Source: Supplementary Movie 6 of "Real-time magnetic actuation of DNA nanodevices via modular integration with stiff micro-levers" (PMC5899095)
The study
The authors build nanoscale devices from folded DNA (a lever, a rotor and a hinge), attach stiff micrometre-long DNA lever arms and a magnetic bead, and test how the assemblies respond to applied magnetic fields. This is a cell-free system; there are no cells or genotype.

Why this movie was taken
It is one of two example movies of the rotor assembly at the same setting. A DNA platform is fixed to a glass coverslip by biotin-streptavidin; a rotor arm is joined to it by a flexible single-stranded DNA pivot and extended by DNA lever arms. The lever arms carry Alexa 488 (shown here in cyan); one end is attached to a 1 µm superparamagnetic bead. An in-plane 40 Oe field rotating at 1 Hz is applied. Single panel, TIRF fluorescence, seen in the plane of the coverslip. Scale bar 1 µm. No clock is printed and the frame interval is not stated. Nothing in the frames labels the bead, pivot or platform.

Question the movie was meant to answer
How do the position, orientation and shape of the labelled assembly behave over time while the field rotates?

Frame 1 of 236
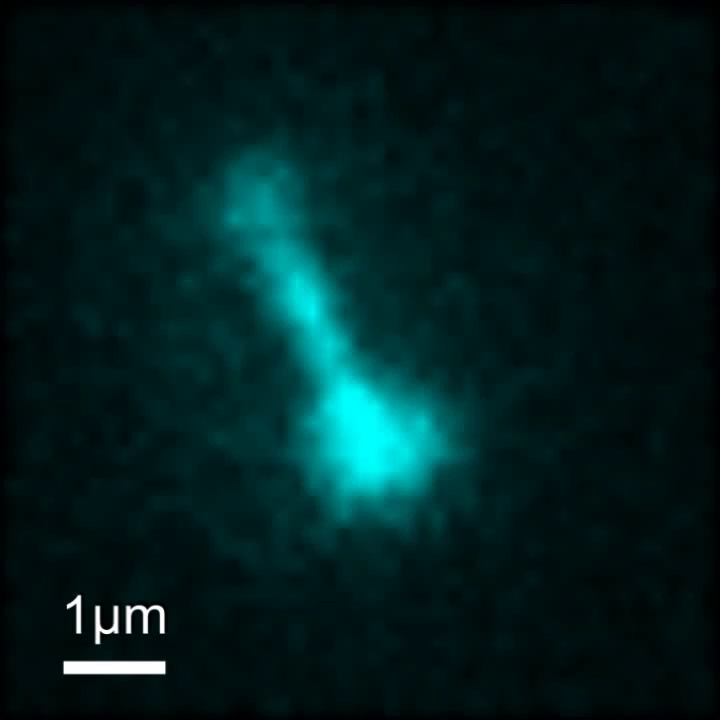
This is a cell-free machine built from folded DNA. Biotin-streptavidin bonds hold an origami platform to the glass, and a short single-stranded DNA pivot, flexible enough to swivel, joins it to a rotor arm. Stiff bundled DNA levers lengthen that arm to micrometres and link it to a 1 µm superparamagnetic bead. The field should pull on the bead's magnetic moment. If the bead has a preferred magnetic axis and is firmly attached, it should follow the 1 Hz field and drag the arm around the pivot against water drag, thermal jostling and any sticking to the glass. The movie tests whether the arm turns as one rigid piece about a fixed point.

In this frame the Alexa 488-labelled levers form a nearly straight shaft, extended rather than coiled, as expected for stiff DNA bundles. The whole assembly spans roughly 3.4 µm. One end swells into an intense mass a little over 1 µm across, probably the bead coated with many labelled levers, though aggregated levers could look similar. The opposite end is fainter and broader, perhaps because it carries less dye, moves during the exposure or lies higher in the evanescent field. The pivot cannot be located yet, and one frame cannot show whether the arm is turning.

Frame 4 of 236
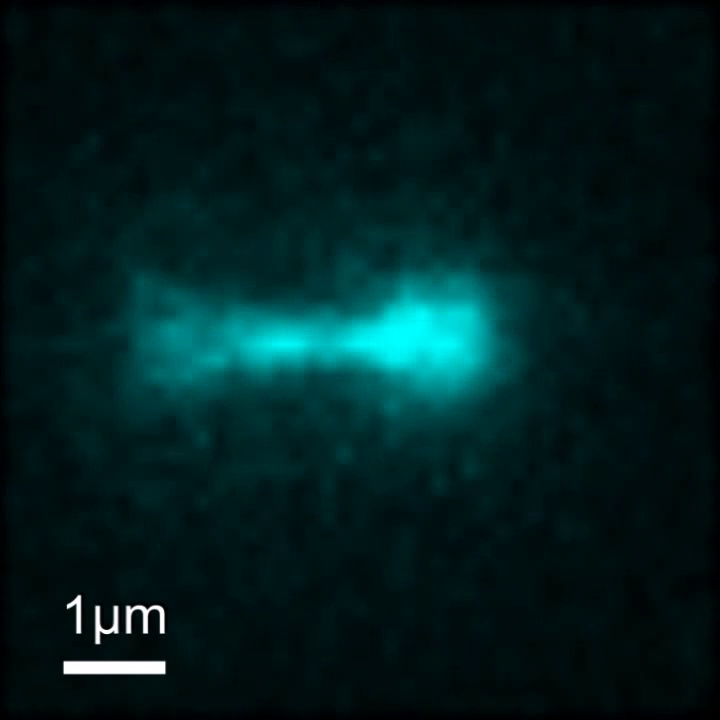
The rotor is turning, and it swivels about a point within its shaft. The bead end swings counterclockwise by about 65° in all, while the fainter end sweeps the opposite way. The successive shaft axes cross near one place, roughly 1.2 µm from the centre of the bright mass. Both ends keep about the same distance from it, so the single-stranded DNA pivot probably lies there, with the platform still held to the glass. This is the motion expected if field torque on the bead passes through stiff DNA levers, although so short a sweep cannot exclude thermal swivelling.

The shaft stays nearly straight, but the fainter end briefly splits into a narrow strand and a diffuse patch on its trailing side, then fans out. Loosely joined levers may lag in the water drag; blur during exposure could add to the fan. The first two frames match even in their noise, so the apparent pause is probably a repeated image. The later steps, about 43° then 22°, hint at uneven turning, but the unstated frame interval prevents a speed estimate.

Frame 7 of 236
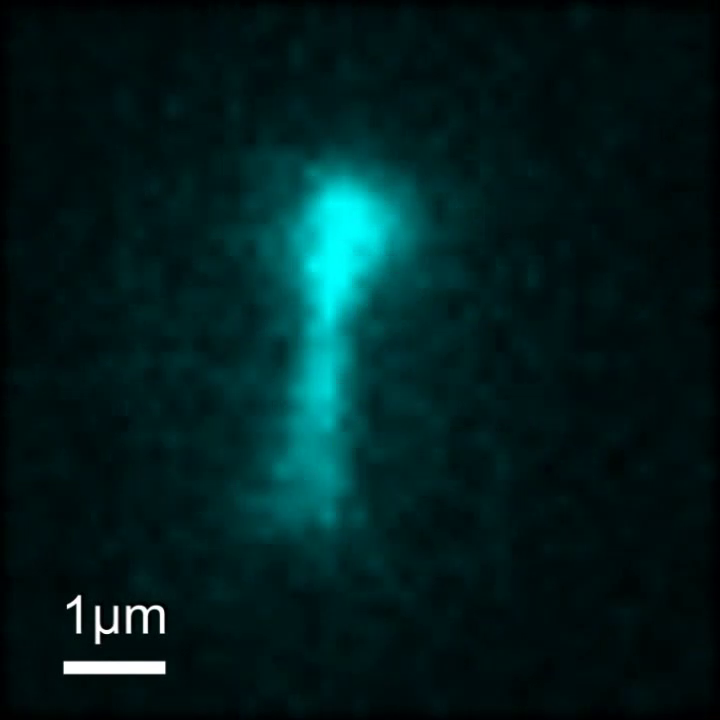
The rotor keeps turning counterclockwise, and the bead end swings about another 84° while the fainter end sweeps the opposite way. Successive shaft axes still cross roughly 1.1 µm from the bead's centre, which supports a single-stranded DNA pivot inside the shaft on an anchored platform. Four distinct steps in one direction, totalling about 150°, now favour field torque over thermal swivelling.

The shaft stays straight, so the stiff DNA levers appear to pass the turning force across the pivot with little bending. The fainter end fans out midway, then narrows to a flare on its trailing side. A faint fringe also trails the bright end, so loosely held levers dragging through water are plausible, though exposure blur would look similar.

The pause is again a repeated image. The two real steps, about 46° and 38°, are more even than the last pair. If the arm follows the field, unique images are probably about 0.1 s apart.

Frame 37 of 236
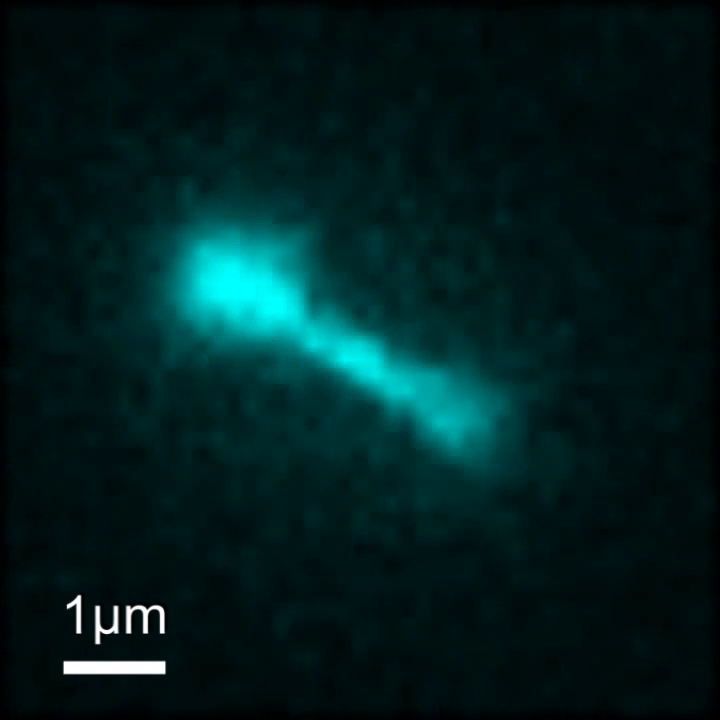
The rotor makes about two and a fifth more counterclockwise turns, so the pivot lets the arm pass full circles with no sign of winding up or jamming. This fits single-stranded DNA, whose backbone bonds can swivel freely. Sustained one-way rotation makes thermal swivelling a poor explanation and points to field torque on the bead. The shaft axes still cross within about 0.1 µm of one spot, 1.0-1.1 µm from the bead's centre, so the platform probably holds firmly to the glass.

The arm turns steadily. About one frame in four repeats its predecessor, so five frames hold three or four fresh images and carry the arm roughly 95-155°. Each fresh image advances it about 36°, and ten make a turn; if the arm follows 1 Hz, they are 0.1 s apart. Only the last step, near 13°, is clearly short, so the arm may have just begun to lag.

The shaft stays nearly straight, showing stiff levers. Its fainter end narrows and flares, now partly on the leading side, which weakens my earlier water-drag explanation. The end is also narrow after the short last step, as rotational blur during exposure would predict.

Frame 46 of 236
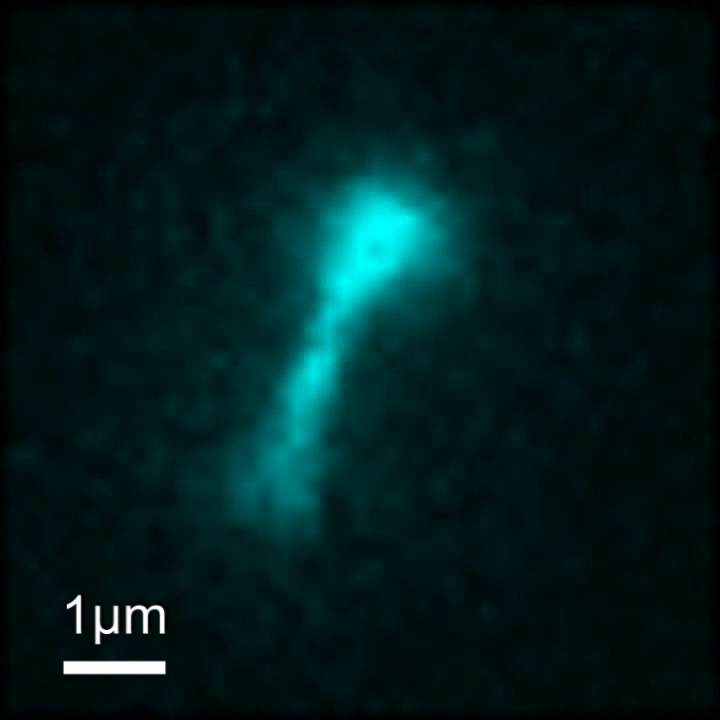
The rotor completes about another three-quarters of a turn counterclockwise, with the bead end swinging roughly 280° and no visible reversal, so field torque still drives the arm. It begins with a rush: after the short step that ended the last stretch, the arm takes two large ones of about 46° and 56°. Together the three average about 38°, so the arm recovers the angle it had just lost, as a lagging rotor should when it catches up with a steadily turning field, although irregular image timing could look the same. It then settles to about 28-49° per fresh image, and the apparent slowing to 20-30° per frame comes from repeated images.

During the fast sweep, the fainter end spreads widest and both ends smear on their trailing sides, which fits exposure blur. Next, the bead's faint fringe lies on the leading side, so drag alone is not enough.

The axes still cross within about 0.1 µm of the same point, showing a firm anchor. The bright mass now sits slightly off the shaft's line, on the trailing side, so the bead joint may be off-centre or somewhat flexible.

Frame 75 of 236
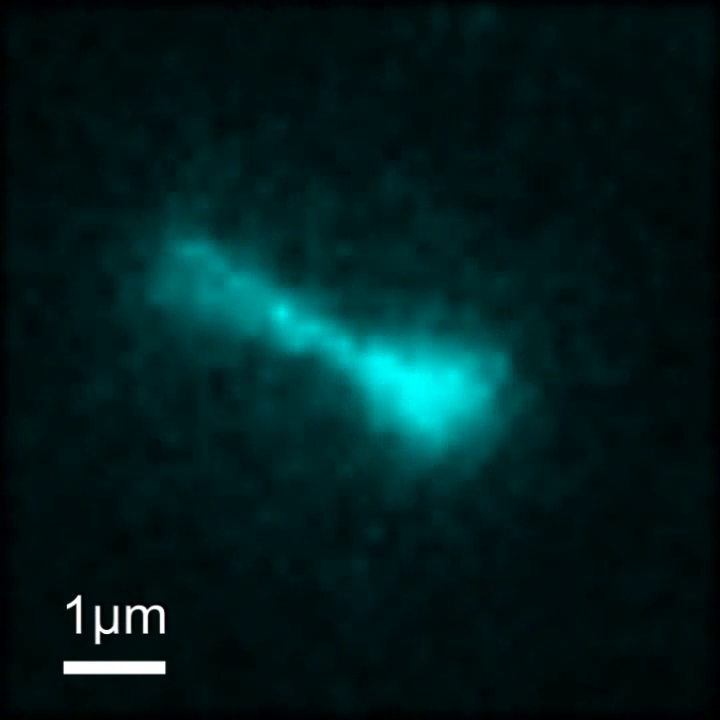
The rotor turns counterclockwise for another one and three-quarter turns or so, with the bead end sweeping about 625°, and the flexible pivot still shows no sign of winding up. The platform also holds: every shaft axis passes within about 0.15 µm of the earlier crossing point.

The arm truly slows at the end. It keeps about 30-40° per fresh image at first, then mostly 25-38°, and the last five steps shrink to 12-19°. Repeated images are no more common here, so they cannot cause this. Stronger drag or friction, a weaker grip of the field on the bead, or a change in the field or image timing could.

The bead mass swings out on the shaft's trailing side, most clearly when a sharp, straight lever runs along its edge. As the arm slows it appears on the leading side instead, within one fresh image. A bead fixed rigidly to one side could not do this unless the arm rolled about its length, so a flexible bead joint is more likely; the field may be pulling the bead ahead of a held-back arm.

The fainter end narrows as the arm slows, as expected if much of its fan is rotational blur rather than damage.

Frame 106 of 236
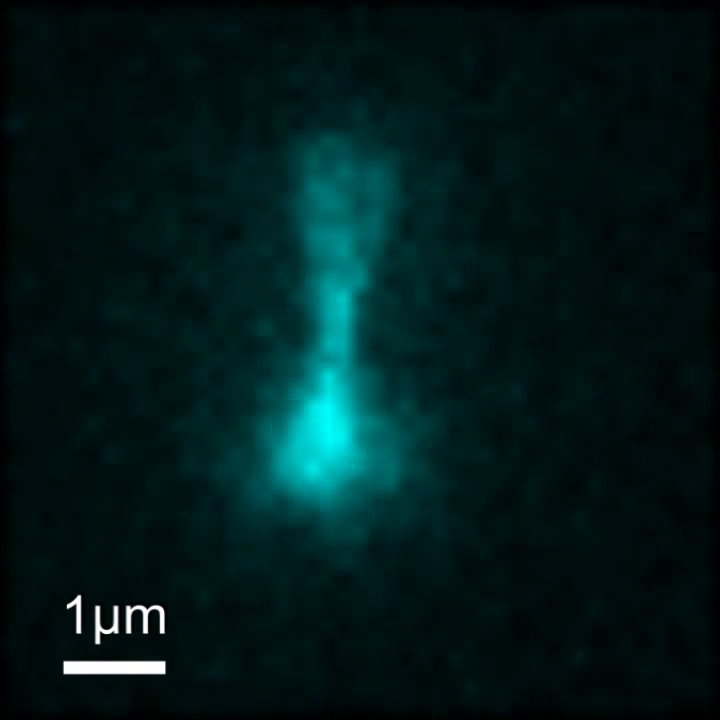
The field keeps driving the rotor counterclockwise for about 1.8 more turns, and the anchor and flexible pivot still hold: the shaft axes cross within about 0.15 µm of the earlier point.

The arm stays slow for most of the first turn, mostly 15-30° per fresh image, then recovers to about 35°. The first full turn takes about 20 frames and a later one about 15, with the arm crossing the same arcs faster the second time. Repeated images are equally frequent throughout, so the change of pace is real, and because it spans all orientations a single sticky spot cannot explain it. Variable friction or drag, a changing hold of the field on the bead, or a change in field or image timing remain.

The fainter end is narrow midway, widens, narrows, and finally forks, with the weaker prong trailing. The fork opens by about 20°, less than the 33-37° the arm turns between fresh images. An arm that moves unevenly during one exposure would leave two such prongs, so blur may explain the fork without any lever coming loose. At nearly the same orientation one turn earlier it was a single strand, so it is not a permanent split.

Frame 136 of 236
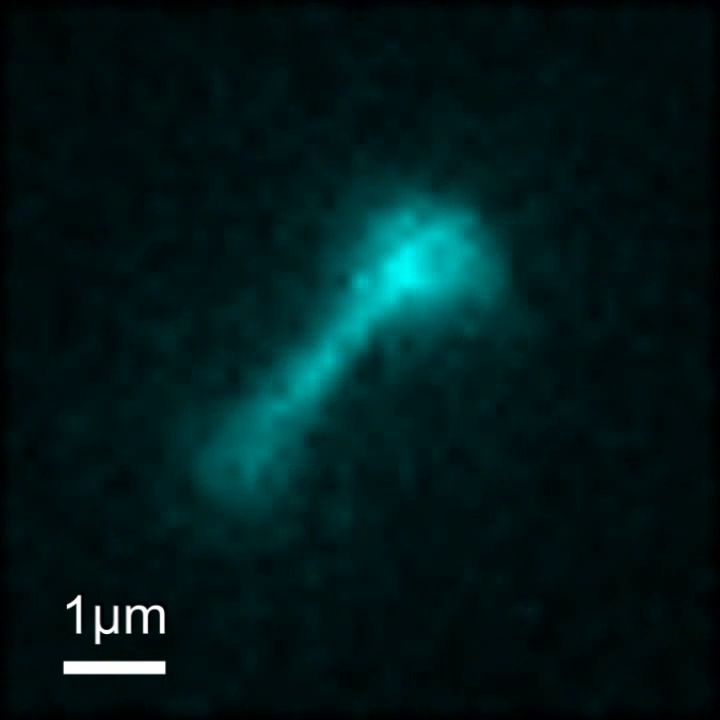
The field keeps turning the rotor counterclockwise, by about 1.4 turns, but more slowly than before: roughly 22° per fresh image against the 35° or so just reached. Advances of about 105°, 80° and 55° per five frames show the arm slowing, before it recovers to about 85-95°. At its slowest it nearly stops, gaining only about 3° and 11° in successive fresh images. The short step before the first rush, and a smaller one during the last slow turn, fell within about 15° of this orientation, so a weak sticky orientation may add to a more general lag. Repeated images are no commoner here and cannot explain the slowing. The shaft axes still cross within about 0.15 µm of the same point, so platform and pivot hold.

During the slowdown the bead mass again shifts from the trailing to the leading side of the shaft, clearest beside a sharp, straight lever, and later trails slightly. Perhaps the bead pulls ahead through a flexible joint while the arm lags; rolling of the arm about its length remains possible.

The forked end closes into a single narrow strand and finally broadens again. It is sharpest when the arm is slowest, so rotational blur probably accounts for much of its fanning.

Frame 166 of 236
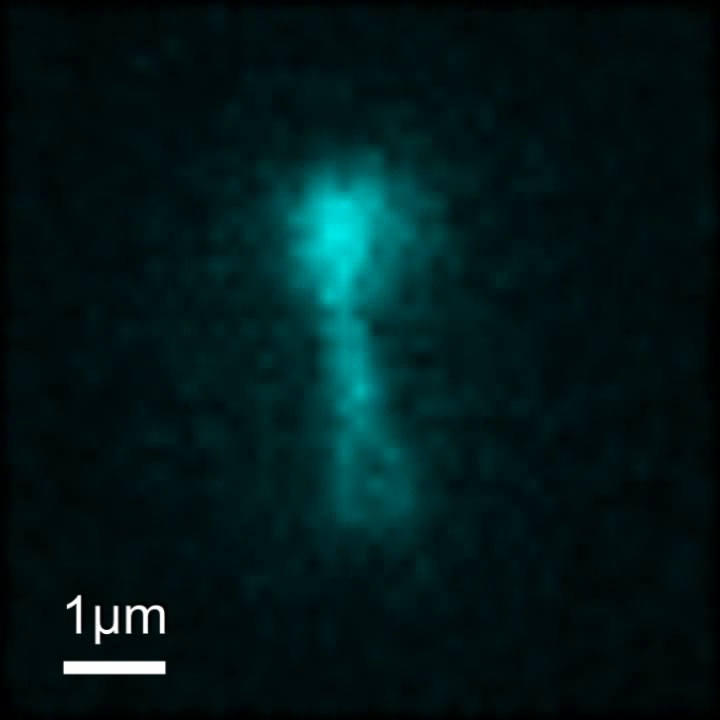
The rotor regains its earlier pace, so the recent slowdown was not lasting damage to the pivot, the anchor or the bead link. The arm makes about 2.1 more turns, counterclockwise at every fresh image, averaging 26° per frame rather than 17°. The axes still cross within roughly 0.1 µm of the same point, so platform and pivot hold.

The five-frame advances fall into two groups: about 100° twice and 130-150° four times. Three or four steps of about 35° give just these values, so repeated images explain most of the unevenness within this stretch. They are equally frequent when the arm is slow, however, so the earlier slowdown was still real. The arm also passes the orientation where it nearly stopped last time with little delay, so any hold there is intermittent.

The bead mass sits mostly on the trailing side again, clearest where a sharp lever runs along its leading edge midway, consistent with drag on a flexible joint. The fainter end fans, narrows and finally forks, now with the leading prong more diffuse. The fork opens by less than the arm turns between fresh images, so uneven motion during the exposure could produce it, and the levers need not be splaying.

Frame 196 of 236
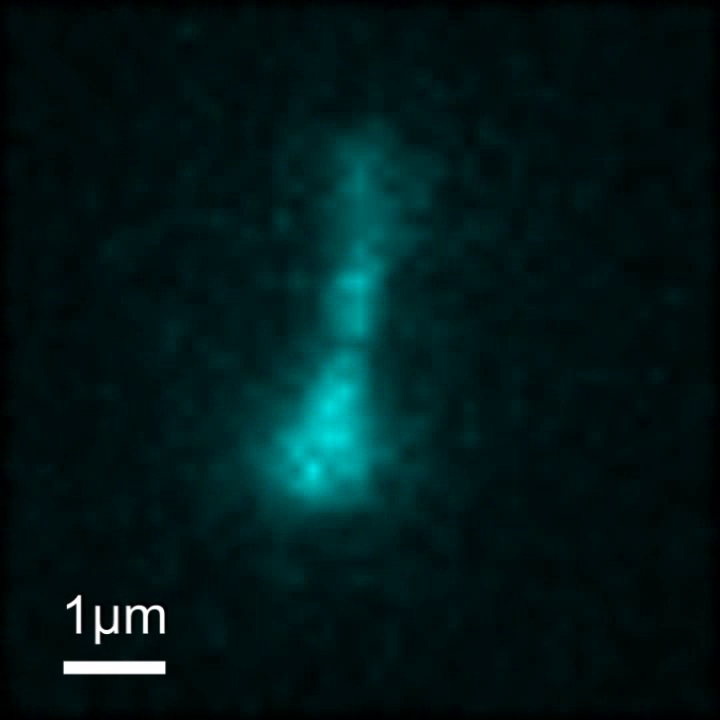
The rotor stalls, its clearest stop so far. Soon after the start the arm stays within about 10-15° for five fresh images, while a rotor at its earlier pace would have turned more than a third of a circle. It then moves off counterclockwise, with steps of about 22°, 40° and 30°. There is no rush large enough to win back the lost angle, so the arm has probably slipped behind the field. It stalls at the orientation where it nearly stopped before, so friction with the glass or a preferred angle of the origami probably holds it there. In other origami rotors, surface interactions raise the torque needed to keep up with the field (PMC13579214).

Overall the arm makes about 1.5 turns at roughly 23° per fresh image, slowing once more to 13-20° before an irregular recovery. The shaft axes still cross within about 0.15 µm of one spot, so platform and pivot hold.

During the stall the bead mass moves from the shaft's trailing side to its leading side, as if the field pulls the bead ahead through a flexible joint while the arm is held. It stays leading as rotation resumes, then lines up and trails during the second slowing, so its side alone does not report lag.

The fainter end is narrowest during the stall and broadens as the arm moves, as rotational blur predicts.

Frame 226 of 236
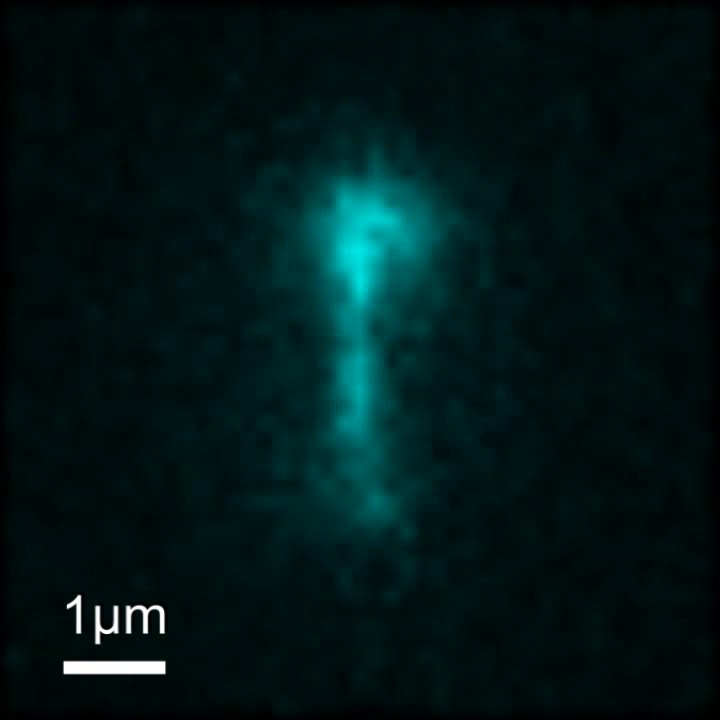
The field still drives the rotor counterclockwise, by about one and a half turns at roughly 18° per frame, and the flexible pivot and the platform's anchor still hold. The shaft axes cross within about 0.2 µm of the same point, although the crossing point has crept slightly to one side over the recording. Slow sliding of the anchor or stage drift could do this. One full turn brings the arm back almost exactly to its earlier orientation.

The arm really is slow. It averages about 25° per fresh image and drops to 12-21° for six or seven in a row, including its passage through the orientation where it stalled before. It does not stop this time, then recovers to about 30°. About one frame in four is repeated, as before, too few to turn a steady 36° step into this pace, so lag behind the field, or a change in field or image timing, must contribute.

The bead mass trails, then swings to the leading side during the slow stretch and stays there through a faster one, before trailing once more. The switch again starts while the arm is slow, but the bead's side does not simply report arm lag. A flexible joint that lets the bead wobble, or rolling of the arm, remains plausible. The fainter end still flares and narrows reversibly.

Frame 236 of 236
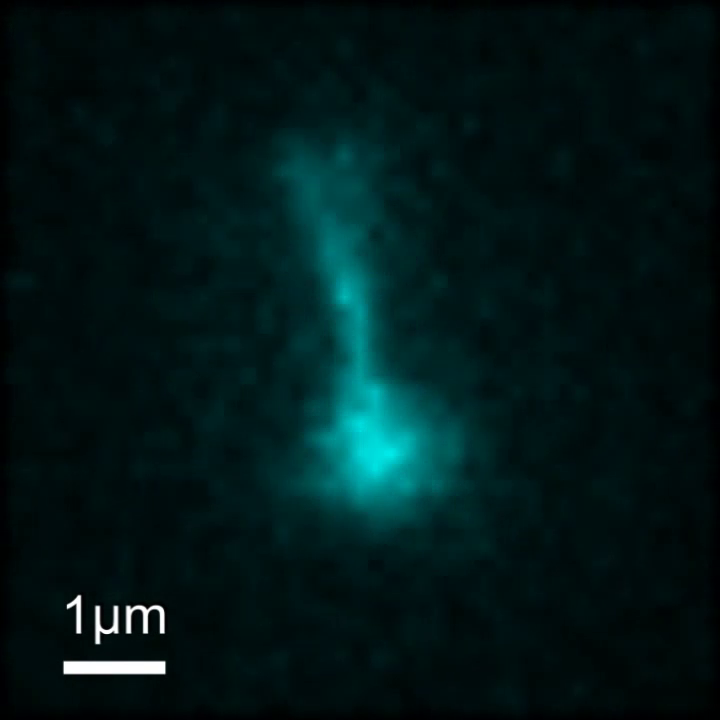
The rotor ends the movie still turning, with the bead end sweeping about 190° more counterclockwise, and the flexible pivot and surface anchor still hold. The shaft axes cross within about 0.1 µm of the same point after roughly 14 turns in all.

The arm hesitates again and partly catches up. It advances only about 30° in the first three frames, including a distinct step near 10°, then takes steps of about 20° before gaining about 45° in one. The slow steps come as it approaches and crosses the orientation where it stalled earlier, so a weak, recurring hold there is likely, though irregular image timing could contribute. The haze around the bead shifts from trailing to leading while the arm is slow, then evens out, as if the bead pulls ahead through a flexible joint.

The faint end is narrow while the arm is slow and flares again at the end, as blur from faster rotation would predict. Another labelled object, probably unbound levers or a second bead, briefly appears nearby and leaves, while the tethered rotor stays put.

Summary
The rotor is a cell-free machine in which torque on a magnetic bead turns stiff DNA levers about a flexible single-stranded DNA pivot. Biotin-streptavidin bonds hold its platform to the glass. The bright mass at one end is probably the bead coated with labelled levers. The bead end moves counterclockwise and the faint end sweeps the opposite way through about 14 turns in 236 frames, with no clear reversal, winding up or detachment. No step between fresh images exceeds about 56°, so the direction is unambiguous. No clock is given, so times are frame numbers.

About one frame in four repeats its predecessor, at a regular rate. Counting only fresh images, the arm turns about 36° per image in frames 1-46, 28° in frames 46-106, 22° in frames 106-136, 35° in frames 136-166, and 23-25° afterwards. These changes are therefore not made by repeated images. In frames 167-172 the arm almost stops, then turns on without regaining the lost angle. Its fluorescence roughly halves by the end, probably mainly through bleaching.

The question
Position: the bead end and faint end circle a point about 1.0-1.2 µm from the bead's centre. The shaft axes stay within about 0.2 µm of their average crossing point, which creeps sideways by 0.1-0.3 µm over the movie, so the anchor holds, with slight sliding or stage drift. Orientation: full turns in one direction, with real slowdowns and one stall. Shape: the shaft stays nearly straight; the faint end narrows when the arm is slow and fans when it is fast, and the bead mass moves from side to side.

Sustained turning fits field torque. The companion example at the same setting turns about 36° per fresh image throughout. If that pace is 1 Hz, fresh images are 0.1 s apart, and this rotor keeps up early and in frames 136-166 but falls about three and a half turns behind overall. Without a clock, a field readout or a field-off control, the lag itself is not measured.

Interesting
The arm hesitates repeatedly at one orientation, to within about 15°: briefly in frames 35-37, nearly stopping in frames 119-122, stalling in frames 167-172, and slowing in frames 208-210 and 227-230. Other passes are hardly delayed, and some slow stretches (such as frames 68-94) cover many orientations. A weak, intermittent hold plus a more general lag is likely; I am moderately confident of the first. Friction with the glass or a preferred angle of the origami could hold it. Other origami rotors show preferred orientations from slight bending of the base plate (PMC11066961), and surface interactions raise the torque needed to follow a field (PMC13579214). Timestamped recordings with a field readout, at several field strengths and on differently passivated glass, would test it.

The bead mass moves from the trailing to the leading side of the shaft during slow stretches (frames 70-73, 114-118, 167-171, 208-211 and 229-232), then may stay leading after the pace recovers. The field probably pulls the bead ahead through a flexible joint, although rolling of the arm is possible; my confidence is moderate. Labelling the bead separately, or using stiffer or multiple attachments, would distinguish them.

The faint end forks and closes again (frames 92, 106, 162 and 166), but its width follows the arm's speed and the forks open less than the arm turns between images. Rotational blur is probably the main cause, and loosely joined levers are not required. Shorter exposures would test it.

